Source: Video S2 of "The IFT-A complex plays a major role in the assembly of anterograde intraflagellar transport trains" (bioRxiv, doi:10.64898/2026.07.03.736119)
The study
IFT moves large protein particles ("trains") in both directions along the flagellum. Trains involve two protein complexes, IFT-A and IFT-B. The authors use inducible RNAi against one member of each complex (IFT140 for IFT-A, IFT88 for IFT-B) and follow IFT in flagella by live imaging and volume electron microscopy.

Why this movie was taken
It is the non-induced control (no RNAi knockdown, according to the text) of the IFT88 RNAi cell line carrying two tagged proteins. Live cell, spinning-disk microscope, two cameras recording both colours simultaneously at 27°C. Left panel: mNeonGreen::IFT140, the IFT-A reporter (green). Middle: tandemTomato::IFT81, the IFT-B reporter (magenta). Right: overlay of the two. The methods give 30 s sequences with 100 ms exposure per image; no clock is printed and playback speed is not stated. The file repeats many frames. Scale bar 5 µm.

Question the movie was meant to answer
How are the IFT-A and IFT-B reporters distributed in the flagellum, how do they move, and do they travel together or separately?

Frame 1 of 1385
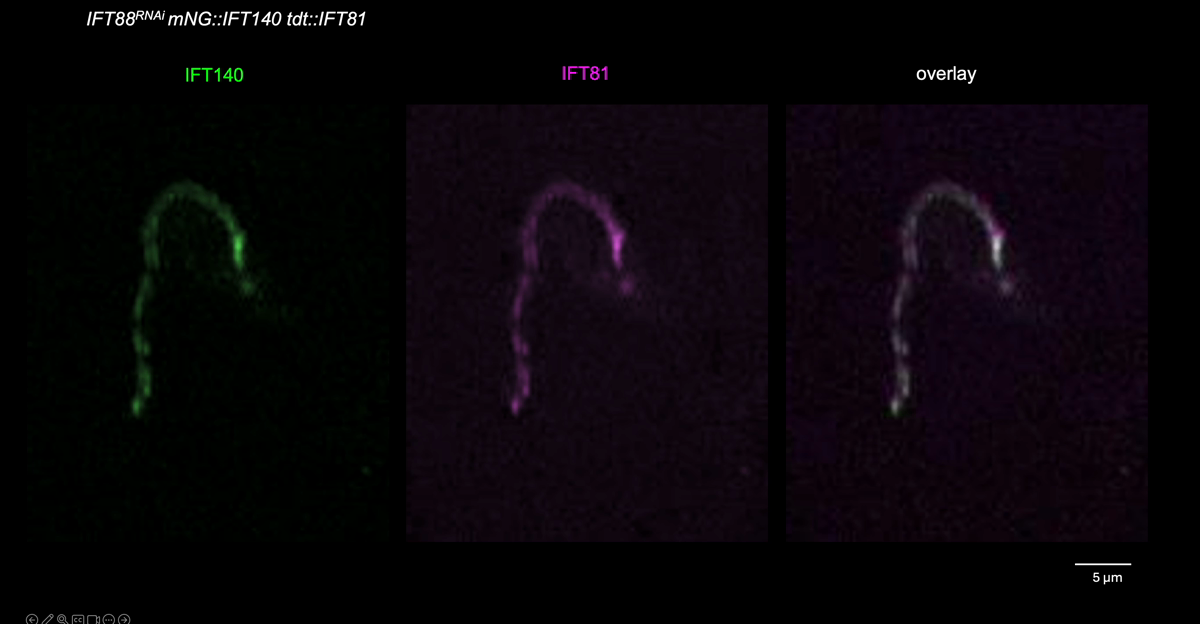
The system is the single flagellum of a live trypanosome, whose trains carry building material to the tip and return components to the base. From other work, kinesin-2 motors drive outward movement and IFT dynein drives the return, and in this species trains lie near two sets of axonemal doublets, 3-4 and 7-8 (PMC4015504). In many cilia, IFT-B is linked mainly to outward transport and assembly, and IFT-A to return and membrane-protein entry, although both normally ride in the same trains. Tagging one member of each complex tests whether they do so here; without knockdown, this cell sets the baseline for removing IFT88.

IFT140 and IFT81 both occupy the flagellum along its whole visible length, with little signal from the cell body. Each is unevenly distributed, in elongated patches that largely coincide in the overlay, as expected if the complexes share trains. A small spot beside the cell body is probably the flagellum base, where a pool of IFT proteins is expected. Both reporters are most concentrated in a bar about 3 µm long that starts 2 µm or so farther along, so this brightest stretch probably lies inside the proximal flagellum. The opposite end, with a smaller accumulation, would be the distal tip. A single frame cannot give direction, speed or co-transport.

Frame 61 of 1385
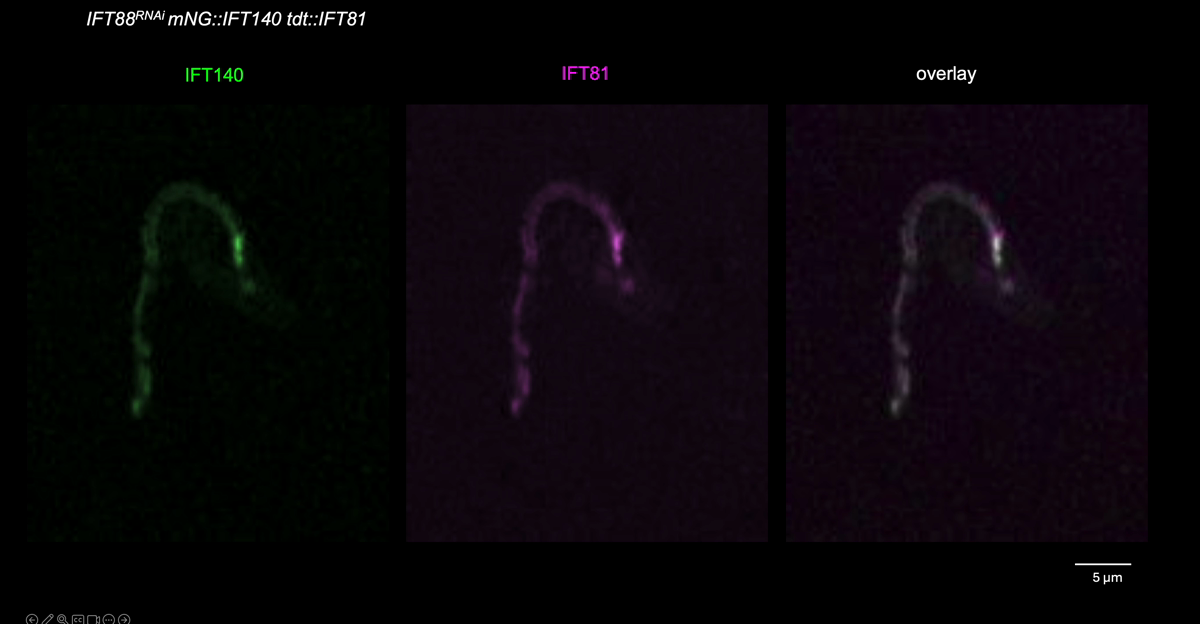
The flagellum keeps its accumulations of IFT protein in place, but this stretch tells little about transport. The picture is held still until its very end, where one new image arrives, so nothing here can be read as paused or changing traffic. The patches of IFT140 and IFT81 along the distal half stay at the same sites, including beads about 5, 3 and 1.5 µm behind the terminal spot; they look softer mainly because the image itself is softer.

The bright bar near the presumed base persists in both reporters, as does the smaller signal at the presumed tip. A faint IFT140 haze now outlines part of the cell body beside the presumed base, probably unassembled protein in the cytoplasm. The flagellum itself barely moves, so later shifts of patches along it should reflect transport rather than beating.

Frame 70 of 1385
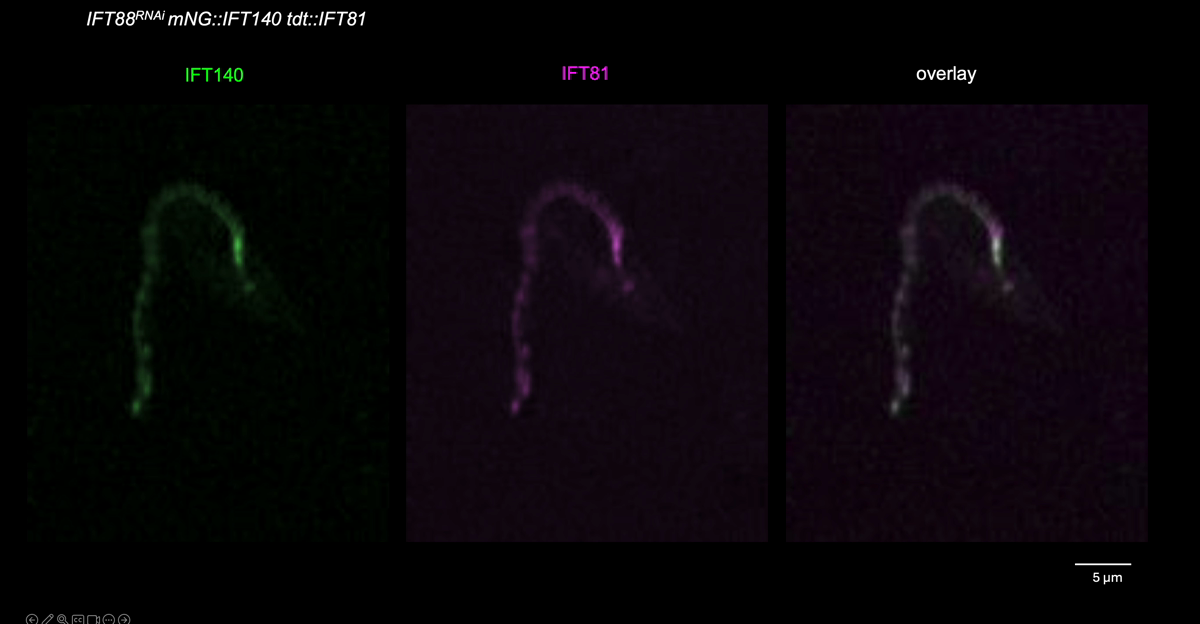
The flagellum hardly changes its IFT distribution here, because only two new images pass, a few tenths of a second at most. Along the distal half, IFT140 and IFT81 keep the same string of small beads, with similar spacing in both reporters, and sharper focus of the picture makes them clearer. The matching spacing favours IFT-A and IFT-B sharing trains. One bead about 5 µm from the terminal spot stays put, but so short a look cannot separate a stalled train from a moving one.

The bright proximal bar and the tip signal persist. IFT81 extends slightly farther along the flagellum than IFT140 at the bar, an offset too small to show separate trains. The small spot carrying both reporters lies within the tapering cell-body haze, which supports reading it as the true base, with the bar a few micrometres along the proximal flagellum.

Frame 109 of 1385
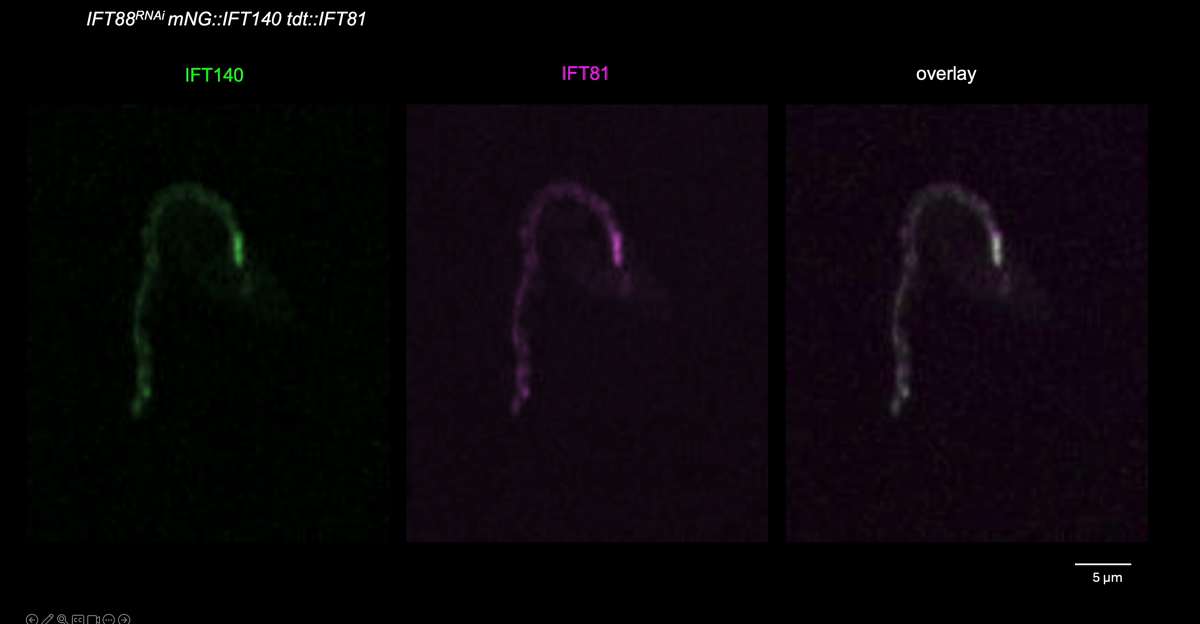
The flagellum moves IFT material toward its tip in the distal part, as expected for kinesin-driven trains. The bead that seemed fixed about 5 µm from the terminal spot fades early on, material brightens next about 4 µm away, and the site about 3 µm away then begins to gain. IFT140 and IFT81 change together in that order, supporting shared trains. The bead was therefore not permanently stalled; it probably paused and moved on, although the steps are close to flicker. The terminal spot weakens somewhat over the same time, while the bead about 1.5 µm behind it strengthens.

The bright proximal bar persists but becomes more compact, and the two reporters overlap more closely there, so their earlier small offset was not fixed; the local IFT-A/IFT-B ratio may have varied briefly, although image compression could contribute. The small spot at the presumed base dims in both reporters, through either IFT protein leaving or a focus change. The flagellum holds its shape.

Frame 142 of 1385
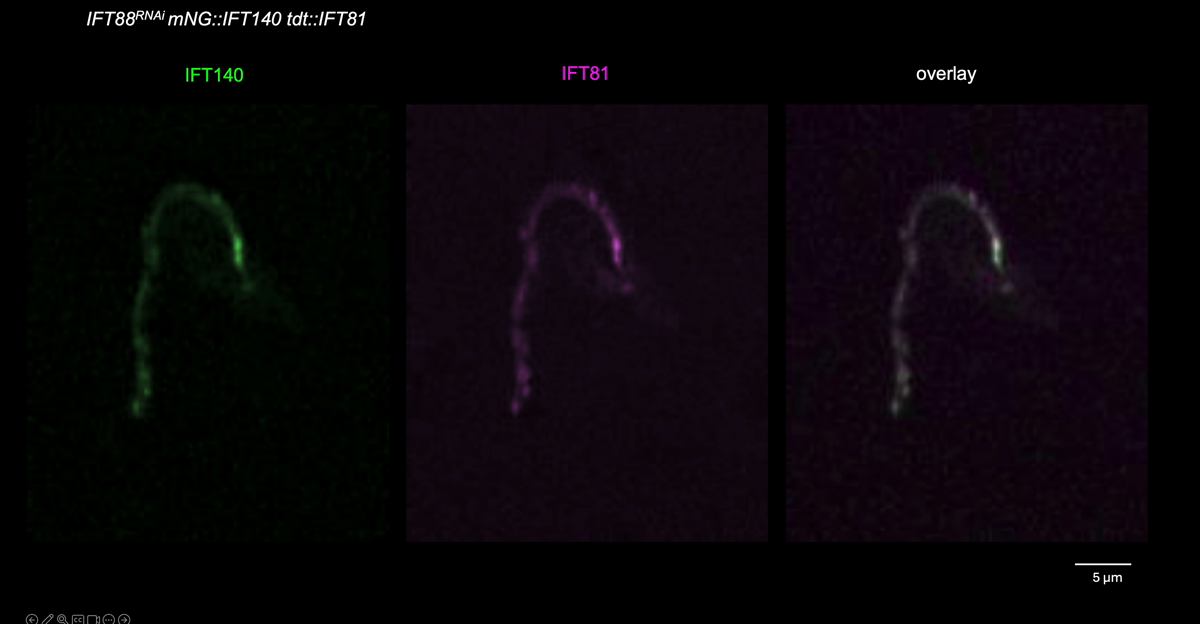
The flagellum sends a train outward from the proximal region, the first movement that can be followed along it. Just beyond the bright bar, along the curve, IFT81 breaks from a fairly even band into a distinct bead with a dimmer stretch around it. IFT140 has a weaker bump at the same place. Over successive images the bead shifts 1 to 1.5 µm away from the presumed base in both reporters, as expected for one outbound train carrying IFT-A and IFT-B. Its start inside the bar cannot be seen, so it may have left the bar or passed through it.

The bar stays bright in both reporters. The small spot at the presumed base is clear again, so its earlier fading was temporary. At the distal end, the bead about 3 µm from the terminal spot gains and then holds its place in both reporters. Brief reporter imbalances along the distal part do not establish separate IFT-A and IFT-B trains.

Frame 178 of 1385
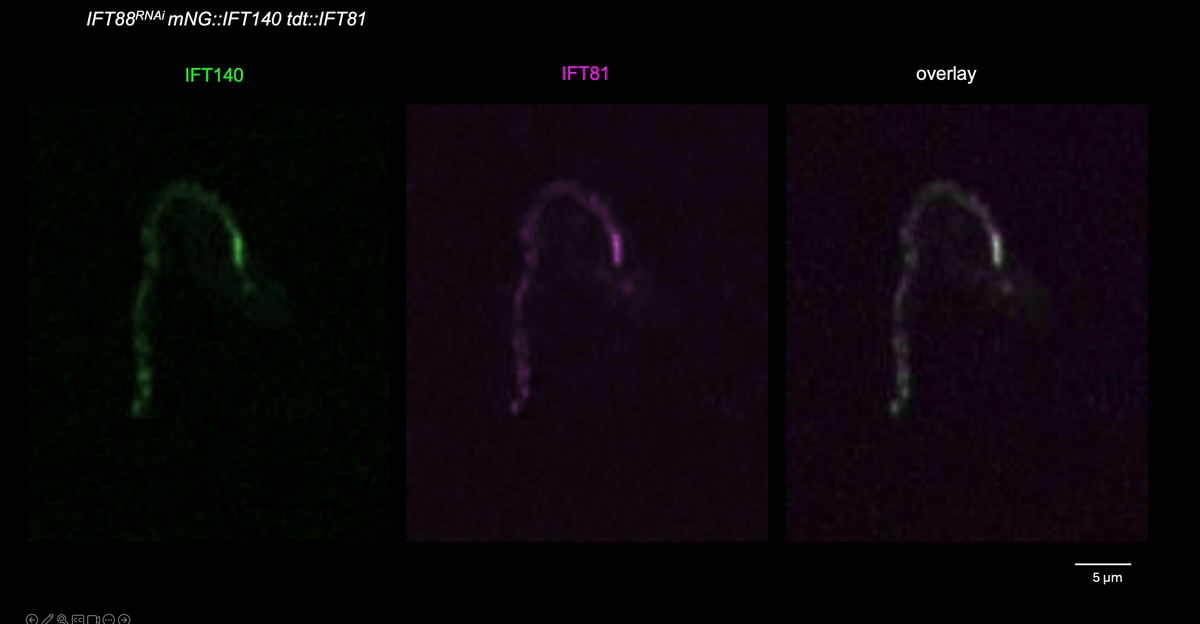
The flagellum carries the train on its curve a little farther outward before losing it from view. The bead of IFT81 and IFT140 shifts slightly away from the bright bar at first, then fades where the curve is broad and blurred, leaving a smoother band in both reporters. It did not turn back before it faded, so it more likely went on outward, or spread out, than returned to the bar.

The bar stays bright in both reporters, with no sign of loss. Along the distal half, brief patches richer in one reporter even out without giving rise to independently moving beads, which weakens any case for separate IFT-A and IFT-B trains. Beads at the distal bend of the curve, and about 3 and 1.5 µm from the terminal spot, hold their places in both reporters. They behave as parked IFT material; arrested trains are sometimes seen in this species (PMC11321045). The tip spot persists with changes too close to flicker to show material leaving.

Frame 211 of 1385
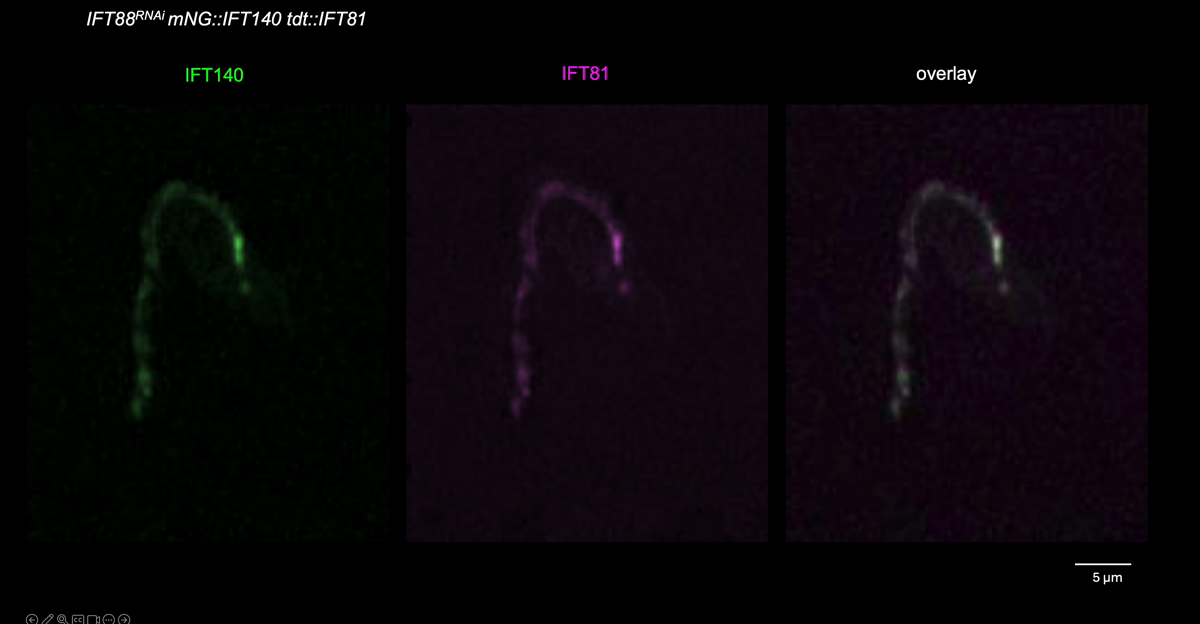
The flagellum shows a train again at the top of its curve, probably the one lost from view just before. The new patch holds both IFT140 and IFT81 and appears 2 to 3 µm farther out than the place where the earlier bead faded, about as far as that bead would have travelled in the gap. It stays within about half a micrometre once formed, so it may be pausing, or a slight change in the curve may put more of the flagellum in line with the view. The link across the gap is likely, not seen.

The small beads at the distal bend merge into a smoother band, unconnected with the patch. The proximal bar ends less continuous, broken into short adjoining spots in both reporters, too late to tell from flicker. The spot at the presumed base becomes more compact, with both reporters still present. Beads near the tip keep their positions.

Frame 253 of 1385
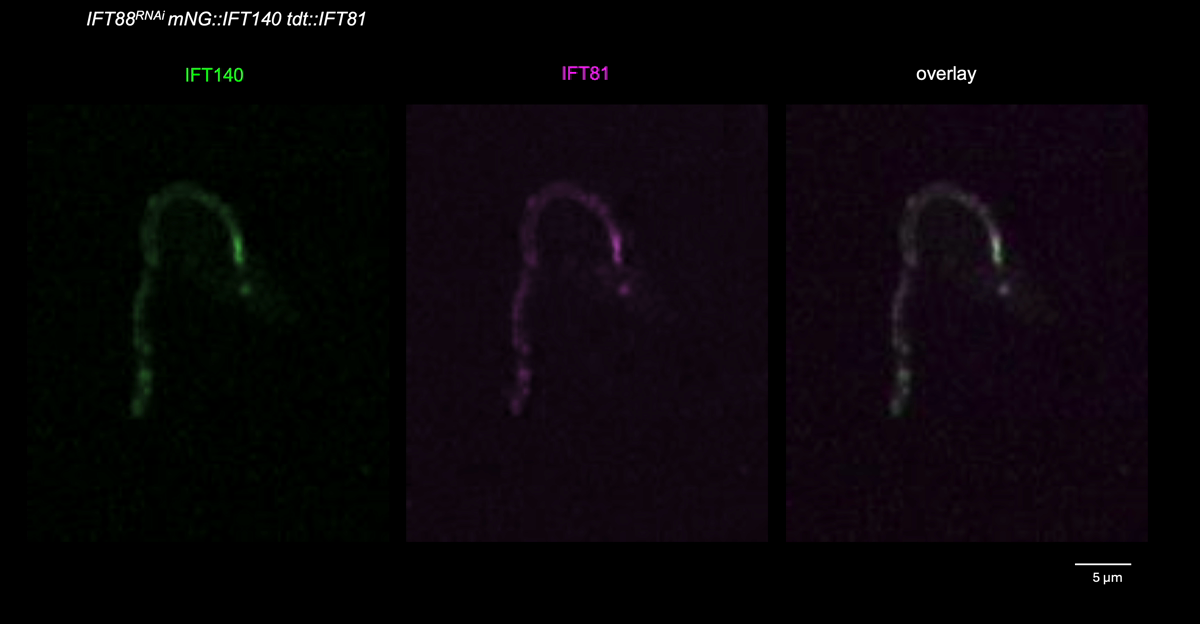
The flagellum carries the patch at the top of its curve outward, so its disappearance there is transport and not simply dispersal. Over the interval the patch shifts about 2 µm down the far side of the arch, from the apex toward the distal bend, in IFT140 and IFT81 together. It dims as it goes, clearest in IFT81, where the arch is broad and slightly blurred. The arch becomes a little rounder, but that change is sideways and too small to account for steady movement along the flagellum. Matching movement in both reporters is stronger evidence for shared trains than matching positions.

The proximal bar becomes more continuous again in both reporters, though slightly dimmer, while the spot at the presumed base brightens. About 3 µm from the terminal spot, a bead carrying both complexes stays put throughout. It is probably paused material, since moving trains would not hold one position.

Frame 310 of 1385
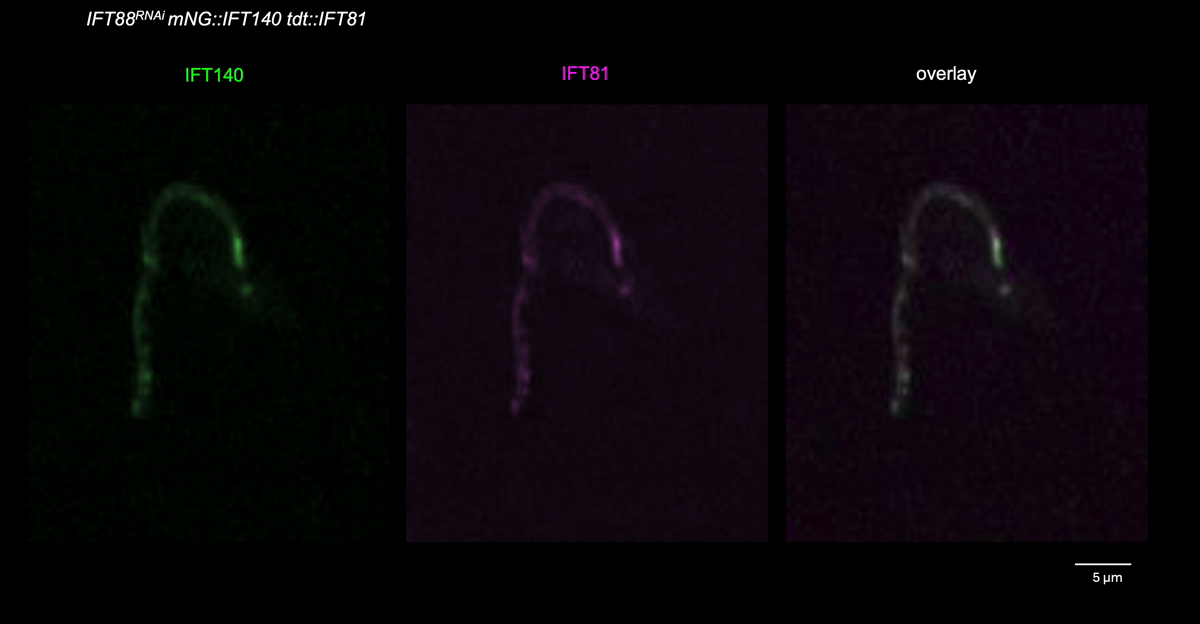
The flagellum moves a train down the far side of its arch and into the distal bend. A bead carrying IFT140 and IFT81 becomes distinct about 3 µm short of the bend and advances in successive images until it reaches the bead already sitting there, which makes the bend brighten. It lies on the line of the outbound patch that crossed the arch before, so it is very probably the same train. Both reporters advance together, as expected if IFT-A and IFT-B share it.

At the other end, the spot at the presumed base becomes elongated toward the bar, and a faint streak in both reporters crosses part of the gap. The spot dims a little meanwhile, which fits a small amount of IFT material leaving the base. The bar itself dims slowly.

The bead about 3 µm from the terminal spot still holds its position on the flagellum, so parked and moving material coexist.

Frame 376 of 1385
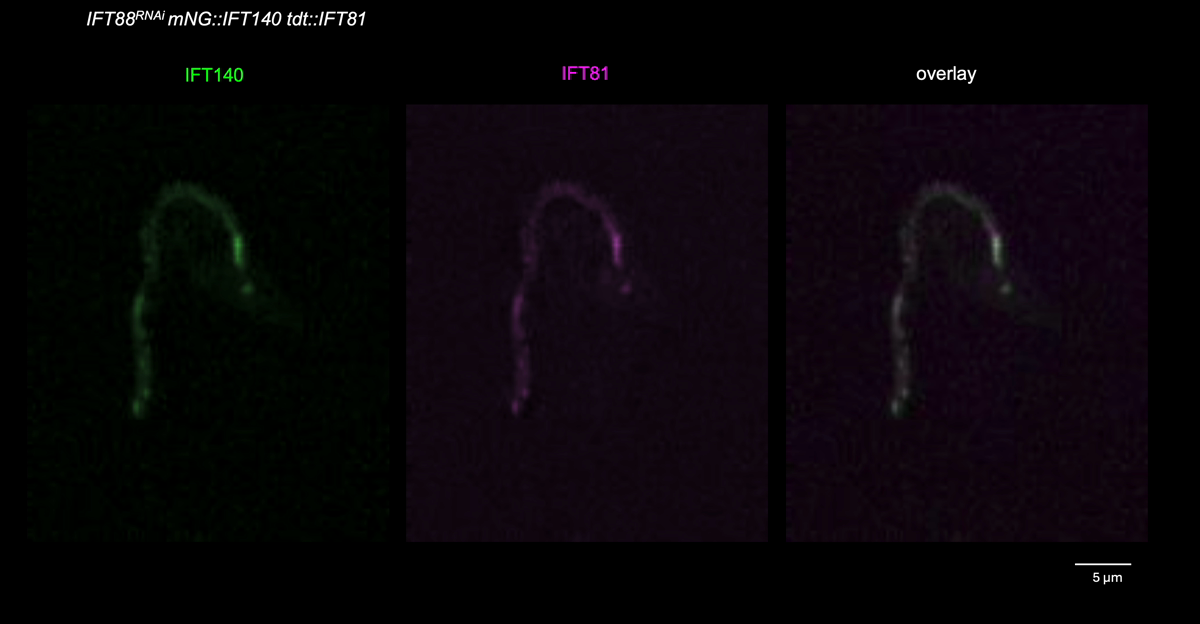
The flagellum carries the train through its distal bend and onto the straight half. The bead carrying IFT140 and IFT81 creeps about a micrometre across the bend, then leaves it quickly. As the bend clears, an elongated patch appears at the proximal end of the straight part and moves on outward, 3 to 4 µm beyond the bend bead by the end. The order and spacing make this one outbound train, which slowed at the bend and then sped up. It brightens as it reaches the straight part, probably because the flagellum there is in better focus. Both reporters make every step together.

The bead about 3 µm from the terminal spot fades in mid-interval, after holding its place for a long time, so it was parked rather than permanently fixed; where it went cannot be seen. The tip spot stands out at the end, too close to flicker to show an arrival. The proximal bar persists, a little dimmer, and the spot at the presumed base is compact and bright.

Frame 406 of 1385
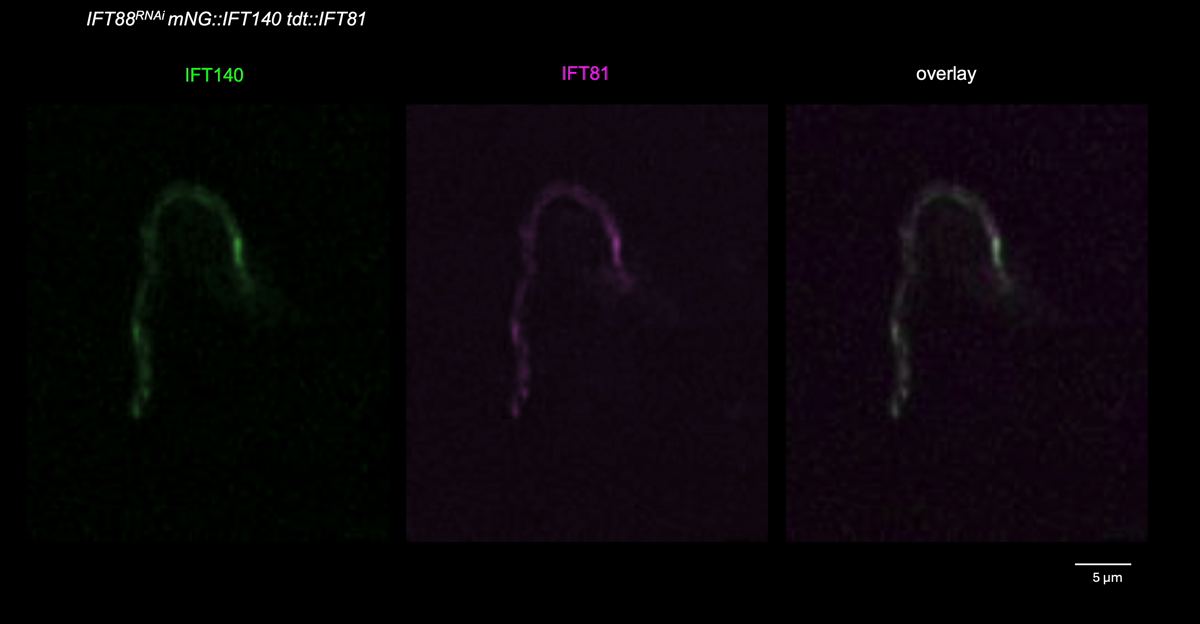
The flagellum continues to drive its train outward along the straight half while the base releases more IFT material. The elongated patch moves about 2 µm toward the presumed tip and tightens into a bead, and the stretch behind it dims. IFT140 and IFT81 make this shift together. If each new image is one 100 ms exposure, the train runs at about 3.7 µm/s, somewhat above the 2.3-2.5 µm/s reported for outward trains in this species (PMC4003483); the printed scale may account for part of the difference.

The spot at the presumed base stretches toward the bright bar and loses over a third of its signal in both reporters, while the gap between spot and bar fills. That order fits a train or cluster of IFT material leaving the base and entering the flagellum; a focus change would not brighten the gap next to it in sequence. In other cilia, departure of a train likewise reduces the base pool (PMC5451262). The bar stays bright, and return transport is not visible in this interval.

